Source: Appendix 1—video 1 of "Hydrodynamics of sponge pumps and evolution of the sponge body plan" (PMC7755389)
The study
The authors combine computer simulations of flow with experiments on the calcareous sponge Sycon coactum, to ask how a sponge apparently lacking a physical gasket around its collar filters pumps and filters water.

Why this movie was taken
It is part of the flow measurements on live, untreated sponges, made for comparison with the simulations. The sponge is a single tube. Water enters through tiny wall pores (ostia) and leaves through one opening (the osculum), here 2 mm in diameter. In the method described, small amounts of 0.2 µm filtered seawater mixed with sodium fluorescein (green) are released next to the ostia, and the dye front is filmed over a short distance (10–20 mm). The green is dye in water, not a cell label. Single colour view; no scale bar, clock or labels in the frames supplied; frame interval not stated. Framing differs between the first and last frames. Other objects in view are not identified by the paper.

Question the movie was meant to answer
Where does dye released beside the sponge go, and how fast does it move?

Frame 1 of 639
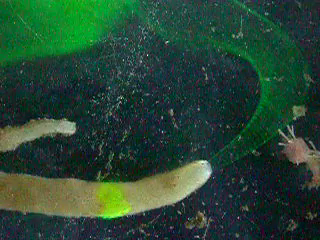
This is a live *Sycon coactum*, a tube of tissue that works as a pump. In sponges of this type, flagellated collar cells (choanocytes) line many small chambers in the body wall. Their beating flagella draw water in through the ostia and push it across the collars, which trap food particles, into the central cavity. The combined flow of all the chambers then leaves through the single osculum at the free tip. The experiment tests this route with fluorescein: dye drawn in at the wall should reappear at the osculum, and its moving front should report the speed of the outflow.

The sponge appears to be pumping already. A faint dyed stream starts narrow at the osculum and widens as it curves away, with smooth, brighter margins that suggest laminar flow. Because it already extends far from the tip, this dye probably came from an earlier release, as may the large diffuse pool beyond it. Meanwhile a concentrated, sharply bounded patch of dye lies on the mid-body wall, while the wall between it and the tip looks undyed. One frame cannot show whether this patch is still outside or already entering the ostia, nor whether any has reached the hidden central cavity.

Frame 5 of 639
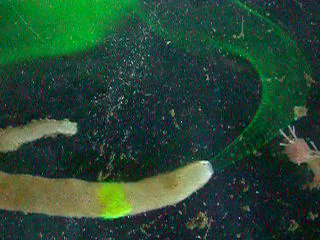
The sponge shows no visible change over these few frames. The dye patch on the mid-body wall keeps its sharp edges and its place on the body, and the wall toward the osculum still looks undyed; the whole scene shifts slightly together, so this is camera movement rather than the sponge bending or the dye advancing. That the patch stays compact suggests its dye is held against or within the wall rather than being swept along the outside, but the interval is too short to show uptake through the ostia.

The faint stream still joins the osculum and keeps its curved outline. That fits steady pumping, although a steady jet can look motionless while water moves through it, so its fixed shape gives no speed. Its faint core between brighter margins may mean that mostly undyed water is now leaving, with older dye lingering at the edges. A new dye front at the osculum would be the clearer test.

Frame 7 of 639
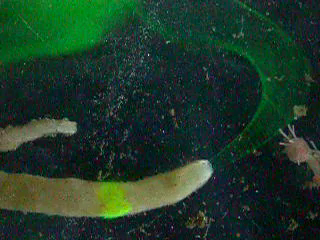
The sponge shows no visible change over these two frames. The dye patch keeps its outline on the mid-body wall, the wall toward the osculum still looks undyed, and no new dye front emerges at the tip. The patch looks slightly duller, but so does the distant dye pool, so this is image brightness rather than evidence of uptake.

A nearly still patch does not mean that pumping has stopped. In sponges generally, inflow is shared among very many ostia over a large wall area, so water approaches each pore slowly, while the combined flow speeds up as it leaves through the much narrower osculum. Dye at the wall could therefore be drawn in with little sideways movement, which would fit the absence of any visible smear along the body. The unchanged stream beyond the osculum remains compatible with steady outflow, but neither uptake nor speed can be read over so short an interval.

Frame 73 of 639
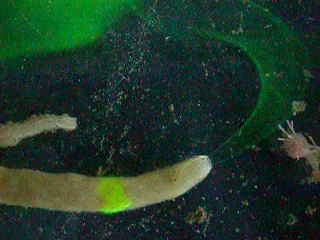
The sponge keeps sending dyed water out through a steady, open osculum, so nothing suggests a contraction that would shut down flow. The dye patch keeps its shape and roughly its brightness on the mid-body wall, with no new front at the tip. Dye lying loose in moving water should drift or thin, and a very faint wisp of dye in the water beside the body does just that: it starts abreast of the brownish spot near the tip and drifts toward the base by about one osculum width in this interval. That the patch stays put in the same surroundings strengthens the case that its dye is held at or in the wall, perhaps among surface spicules, in slow canals and chambers, or bound to tissue.

The near part of the outflow stream keeps its path, while its far arch creeps outward, away from the body. Very faint bands travel outward along the stream's inner margin, about 0.04 osculum widths per frame some two widths from the rim. They are weak, but they suggest that the stream is moving and not left-over dye standing still.

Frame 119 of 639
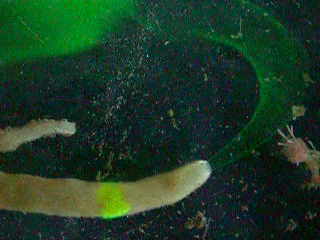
The sponge is probably still exporting dye. Its outflow remains dyed right up to the osculum, with both margins at least as distinct near the opening as before. A jet should carry leftover dye away, so its persistence suggests that the wall patch, or another store of dye inside, is still feeding the stream, with too little dye lost to dim the patch visibly. The stream therefore need not come from an earlier release, and the suggested clearing of its outer margin does not hold up. No dye pulse is visible crossing the gap, so the link remains an inference.

The paired margins also fit this route. In a tube fed through its walls, water entering farther from the osculum tends to occupy the core, while later inflow wraps around it. Dye entering partway along could thus leave as a hollow sheath, brightest at its edges in side view. The osculum stays open and the near bend holds its place, so pumping looks steady. The far arch keeps easing outward and the faint wisp beside the body keeps drifting baseward, so the surrounding water is moving too.

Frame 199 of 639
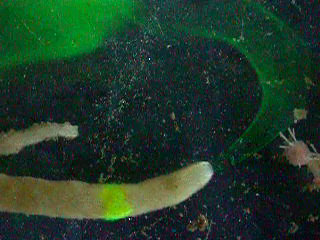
A disturbance from outside shakes the sponge and prints moving bands on its outflow. From about frame 179 the sponge's tip, its tentacled neighbour and the debris all begin to wobble slightly, about once every 16 frames. That shared beat points to a jolt to the dish or camera, not to the sponge contracting. Within a few frames the smooth dyed margins beside the osculum break into bright and dark bands. The bands travel outward through the water, so they are a real change in the flow and more than image shake. A jet's edge, where outgoing water drags on still water, rolls up easily when the opening or surrounding water is shaken, which is the likely cause.

The first dark band leaves the rim at about frame 185 and lies nearly one and a half osculum widths out by frame 199, moving about 0.06 widths per frame. On a 2 mm osculum that is roughly 0.12 mm per frame, though edge structures probably lag the core. Dye remains in the stream right up to the rim, so the dark band is not the end of the dye supply. The wall patch is unchanged.

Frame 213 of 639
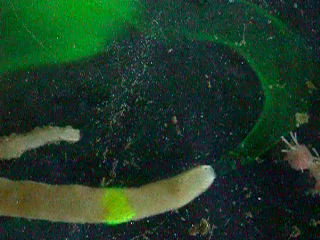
The sponge keeps pumping while the disturbance travels down its outflow. The first dark band has moved from nearly one and a half to about two osculum widths from the rim, roughly 0.04 widths or 0.08 mm per frame if the osculum is 2 mm. More bands follow behind it on both margins, so the stream near the tip now looks like broken wisps. Their outward motion in step with the wobble of the scene marks them as shaken-up folds in the jet's edge, where outgoing water shears against still water, and not as scraps of old dye being cleared. Dye still fills the stream as far as the rim.

The bands slow as they go, as expected for a jet that widens and drags surrounding water along. Without the frame interval this stays a speed per frame. The osculum does not narrow and the wall patch remains compact and undimmed, so the jolt has not visibly made the sponge close or release its wall dye.

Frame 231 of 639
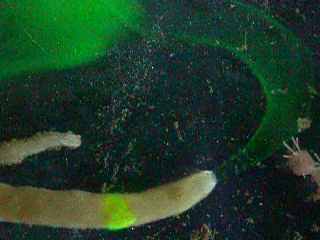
The sponge's outflow carries the train of bands steadily onward, good evidence that pumping continues. The first dark band has advanced another three-quarters of an osculum width or so in 18 frames, to nearly three widths from the rim, and new bands keep leaving the tip behind it about every 16 frames, the same beat as the wobble of the tip and its surroundings. Close to the rim the bands move at about 0.05 to 0.06 osculum widths per frame, much as at their first appearance, and they slow to about 0.03 where the leading band now is. The slowing along the stream therefore reflects distance from the osculum and not a drop in pumping.

The broken look of the stream beside the tip is this banding, with dye still present between the bright folds. In freshwater sponges, vigorous shaking can trigger a slow inflation and contraction (PMC3890488). Here the osculum shows no narrowing and the body no shortening, though such a response might take longer than this interval. The wall patch stays compact and bright.

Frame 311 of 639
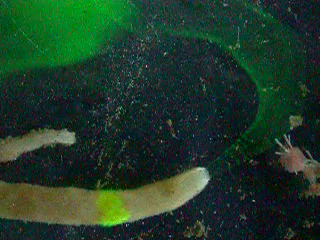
The sponge is still releasing dyed water, and its outflow is settling after the jolt. The leading dark band travels on to about five osculum widths from the rim before fading into the arch. Behind it bands continue at the same 16-frame beat, but become fainter, while the wobble of the tip dies away. As they weaken, the stream's inner margin again looks like a thin, continuous line to the osculum rim. Its broken appearance therefore came from disturbed flow and not from an interrupted supply of dye.

Near the rim the bands still move at about 0.05 to 0.06 osculum widths per frame, which supports steady outflow. The dye could be a weak leak from the wall patch, carried along the cavity wall and out at the rim, or dye slowly washing from canals after an earlier release. Meanwhile the faint wisp beside the body drifts baseward until it lies abreast of the patch, while the patch itself neither spreads nor dims. The contrast shows that loose dye moves in this water and the patch's dye does not.

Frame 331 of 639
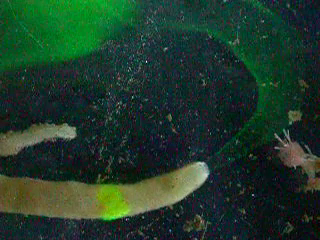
The sponge's outflow continues at an unchanged pace. Its body and the surrounding objects shift together, so this is camera movement rather than bending, and the osculum stays open. The thin inner margin of the stream still runs to the osculum rim, and faint bands still move outward along both margins at about 0.05 osculum widths per frame near the tip. The wall patch keeps its outline and brightness, and no dye is seen crossing the wall, so the source of the released dye remains unresolved.

The stream also keeps its near bend, arching back toward the large dye pool. An osculum's jet alone would tend to travel straight, so a slow background current probably turns it once its momentum fades. The faint wisp beside the body supports this, as it drifts toward the base, the same way the stream bends, at about a quarter of the speed of the bands near the rim. Beyond the bend, dye movement therefore reflects the surrounding water as well as the choanocytes' pumping, so motion close to the osculum is the fairer measure of outflow.

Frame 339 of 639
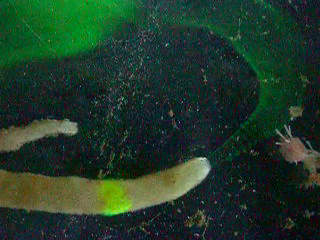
The sponge shows no clear change over these eight frames. The osculum stays open, the body and its surroundings shift together with the camera, and the stream's thin inner margin still reaches the rim. Faint bands remain on its margins, but so few frames cannot give an independent speed. This remains compatible with steady pumping and a weak release of dye, with nothing seen crossing the wall.

The dye patch still spans the visible width of the body without spreading lengthwise, and is brightest along the flank away from the smaller tube. *Sycon* anatomy could explain this: its choanocytes line many finger-like chambers set radially in the wall, each emptying inward into the central cavity. Dye entering them would be carried mainly across the wall, with little passing to chambers farther along. The bright flank probably marks where most dye was released, or a dyed surface layer seen edge-on, so the patch alone does not prove uptake.

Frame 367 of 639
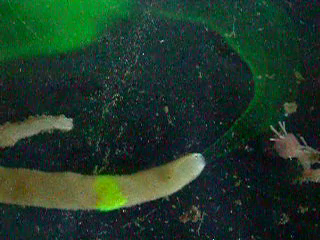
The sponge shows no clear change. Its body and surroundings shift together with the camera, the osculum stays open, and the stream keeps its near bend. The stream's thin inner margin still reaches the rim, and faint bands still slide outward along it, at about 0.04 osculum widths per frame two widths from the tip. Continued pumping with a weak release of dye remains the best fit.

The wall patch again neither dims nor spreads. The collars are unlikely to be holding its dye as they hold food, because fluorescein is a dissolved molecule far smaller than the gaps between collar microvilli and should pass through with the water. The lasting patch therefore more likely reflects dye bound to tissue, soaked into the tissue between chambers, or lodged outside the main flow. Alternatively, if the movie runs at an ordinary video rate, which is a guess, these 28 frames cover only about a second, and slow washout could go unseen.

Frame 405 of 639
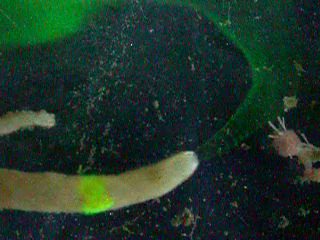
The sponge shows no clear change, and it is not swelling even though it looks larger. The view enlarges by roughly 8%, mostly late in this interval, and the body, dye patch, smaller tube and surrounding objects all grow apart in proportion. Scaled that way, the patch is no wider and no closer to the osculum, so its dye has neither spread through the wall nor advanced visibly along the body.

The open osculum and the unchanged near bend of the stream still fit steady pumping. The stream's thin inner margin still reaches or nearly reaches the rim, and its faint bands move outward at about 0.05 osculum widths per frame near the tip, the same pace as before once the enlargement is allowed for. In other sponges, contractions that reduce flow usually develop over many seconds to minutes, so steadiness here may simply reflect a short interval.

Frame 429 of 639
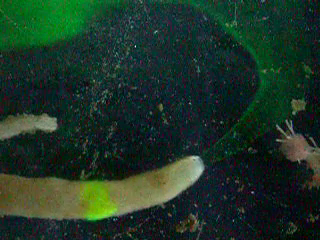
The sponge shows no clear change. The view enlarges by a few percent and shifts, carrying the body, dye patch and neighbouring objects with it, so the sponge is neither growing nor bending. The patch keeps its proportions and its distance from the osculum. Its slightly more even brightness is within the image's colour flicker and is not evidence of fresh uptake.

The pale tip keeps its width, and the stream's thin inner margin still runs almost to it, with faint bands moving outward at an unchanged pace, which fits continued outflow through an open osculum. In *Sycon* generally, the rim around the osculum is thin-walled and lacks choanocyte chambers, which probably explains the paler look. Water there would be pushed along by chambers farther down the body, so the tip acts as an outlet, not as part of the pump. No dye is seen crossing the wall from the patch.

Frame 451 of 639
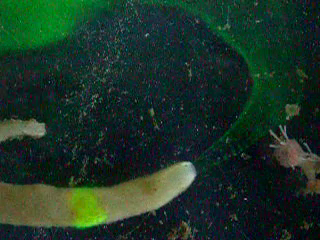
The sponge shows no clear change. The body, dye patch, smaller tube and surrounding debris shift together with the camera, and the open tip and the patch keep their spacing. The stream's near bend also stays in place against nearby debris. A steady bend alone would be weak evidence, because dye already in the water could hold this shape for a while. The faint bands still moving outward from the tip at about 0.05 osculum widths per frame are better evidence that pumping goes on unchanged.

The small particles beside the dyed wall hold their positions relative to the body and are not drawn toward the ostia. This does not argue against pumping: suction spread over the whole wall should be weak at any one point, and the particles have probably settled or stuck to the bottom. They therefore cannot serve as tracers of inflow. The patch has not spread.

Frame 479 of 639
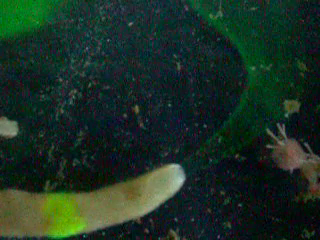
The sponge shows no clear change and is probably still pumping steadily. The view enlarges by roughly 10% and shifts, spreading the body, dye patch and neighbouring objects apart in proportion, so the sponge is neither elongating nor bending. Allowing for this, the patch keeps its width and its distance from the osculum. Its slightly softer edges match a general loss of sharpness, so they are not evidence of dye diffusing through the wall.

The stream's thin inner margin is harder to follow near the tip by the end. Because fine debris blurs as well, this does not show that the weak release of dye has stopped. Faint bands still travel outward at about 0.05 osculum widths per frame near the tip, so outflow continues. Farther out, the bend keeps its place against nearby debris, so the balance between the sponge's outflow and the current that probably turns it has not visibly shifted.

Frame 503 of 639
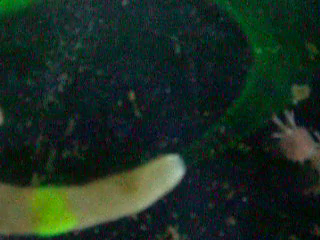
The sponge shows no clear change and is probably still pumping steadily. The view enlarges by roughly another 10%, but a brownish spot on the wall gives a useful landmark: it keeps its relative position between the dye patch and the osculum, so neither stretch of the body has visibly shortened or lengthened. That argues against a contraction along the tube, though a small squeeze of its internal canals could go unseen. The spot itself could be pigment, material inside, or something stuck to the surface. The patch has not spread toward it.

The stream's thin inner margin is faintly traceable almost to the osculum rim again, even though the view is softer. Its earlier faintness therefore probably reflected image quality and not a pause in dye release. The bend stays beside the same debris, and faint bands keep moving out along the margins at the same pace per frame, consistent with unchanged outflow.

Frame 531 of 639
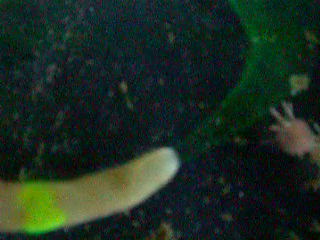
The sponge shows no clear change and is probably still pumping steadily. The view enlarges by a few percent and shifts, carrying the body, its brown spot, the dye patch and nearby objects together. The patch has neither widened nor approached the osculum, and the pale tip keeps its width. Dye between the tip and the stream looks slightly broader and hazier by the end, but the change is close to the flicker and softness of the view, so it is not a convincing new front.

The stream's inner edge stays well defined where it bends, which fits smooth, laminar flow. Fluorescein diffuses only tens of micrometres in a second, far less than the 2 mm osculum, so a boundary can stay sharp unless flow stirs it. The patch's sharp edges are therefore weaker evidence of binding than I implied; its failure to drift is the better clue that its dye is held. Faint bands still moving outward on the stream's margins, at about 0.04 osculum widths per frame two widths out, show that the outflow has not slowed.

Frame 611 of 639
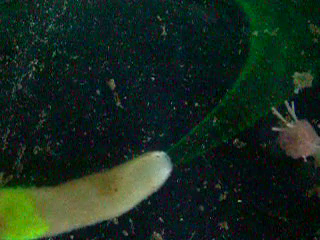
The sponge is still releasing faintly dyed water through an open osculum. As the view comes into focus midway through this interval, both margins of the stream can be traced back to the tip, the inner one as a thin, continuous line to the rim with only weak dye between them. The broader haze noted at frame 531 was therefore blur and not new dye. Very faint bands still ride outward along the margins, about one every 16 frames, at the same pace as before, so the flow is laminar with a slight ripple at its edges. The dimmer core still fits dye leaving mainly in water next to the cavity wall, though its source remains unproven.

The wall patch keeps its distance from the osculum once the slight enlargement and drift of the view are allowed for, so the body has not visibly shortened and the dye has not advanced. The wall's finely fuzzy outline probably reflects projecting spicules, which could trap some dye at the surface.

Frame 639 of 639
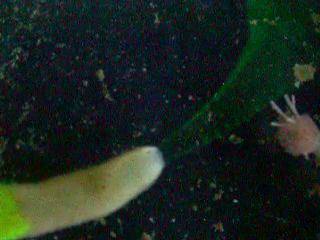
The sponge ends the movie pumping, probably as steadily as throughout, with its osculum open. The view enlarges by about 7% and softens; the wall patch, brown spot and pale tip separate in proportion, so the body has not contracted and the dye has not advanced along it. The stream's margins fade near the rim late in the interval, but fine debris softens too, so this is not evidence that dye release has stopped.

Faint bands still move outward along the margins at 0.05 to 0.06 osculum widths per frame near the rim, as they did in the middle of the movie. On a 2 mm osculum that is about 0.1 mm per frame. If the video rate is ordinary (a guess), the movie lasts some twenty seconds and the stream's edge moves at roughly 3 mm per second. The core probably runs faster, because the edge is slowed by still water. Water near the osculum must then have been replaced many times, so dye that stays traceable to the rim suggests a continuing supply from inside, with the wall patch the obvious but unproven source.

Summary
*Sycon* is a pump with many inlets and one outlet. In sponges of this type, flagellated choanocytes draw water through the ostia into wall chambers, push it into the central cavity and expel it through the osculum. At frame 1 a dyed stream already extended from the osculum and curved away, while concentrated dye sat on the mid-body wall. The stream stayed joined to the osculum to the end, so weak, continuing dye release fits best. At about frame 179 an outside jolt set the scene wobbling every 16 frames or so. The stream's margins broke into bands that left the rim from about frame 185 and travelled outward, strongest to about frame 280 and fainter afterwards. They moved at the same pace per frame to frame 639, so pumping was probably steady despite the jolt. The wall dye never visibly spread, and the body showed no contraction. A faint wisp of loose dye beside the body drifted toward the base, which reveals a slow background current.

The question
Partly answered. Dyed water leaves through the osculum and forms a smooth, curved stream. Dye beside or within the wall stays in a compact patch from frame 1 to 639. No frame shows it entering the ostia, crossing the cavity or emerging, so the link between patch and stream is inferred. Speed is answered only per frame: bands on the stream's edge move about 0.06 osculum widths per frame one width from the rim, 0.04 at two widths and 0.03 at three. With a 2 mm osculum that is about 0.12, 0.08 and 0.06 mm per frame. At 30 frames per second, which is a guess, it would be about 3.5 mm per second near the rim. This is the speed of edge structures, so the core is probably faster.

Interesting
1. The wall holds dye in a sharp band while loose dye nearby drifts past it. Dye may lodge among spicules, soak into tissue or move mainly radially through chambers. Persistence is clear; the cause is uncertain. Confocal sections of living wall, longer washout and comparison with a non-penetrating dextran dye could separate these.

2. The jolt turned a smooth stream into a natural speed marker. The bands keep their 16-frame beat after the wobble of the tip can no longer be detected. The dish water may still be rocking faintly, or the jet's edge may have its own preferred rhythm. The bands and timing are clear; their upkeep is a guess. Tapping the dish at known frequencies, then with pumping blocked, would tell.

3. The far arch opens outward by about one osculum width by frame 200 and one and a half to two by frame 320, while the near bend holds. The jet may be slowly displacing older dyed water, or the background current may be carrying it. I am confident of the shift, but not its cause. Particle tracking with the sponge pumping, then with pumping blocked, would separate them.

4. The stream has brighter margins and a dim core. Water from different wall levels may leave in layers with little mixing, or slow edge water may simply retain dye. The pattern is clear; layering is a guess. Release timed dye pulses at several distances from the osculum and image the jet in cross-section with a light sheet.

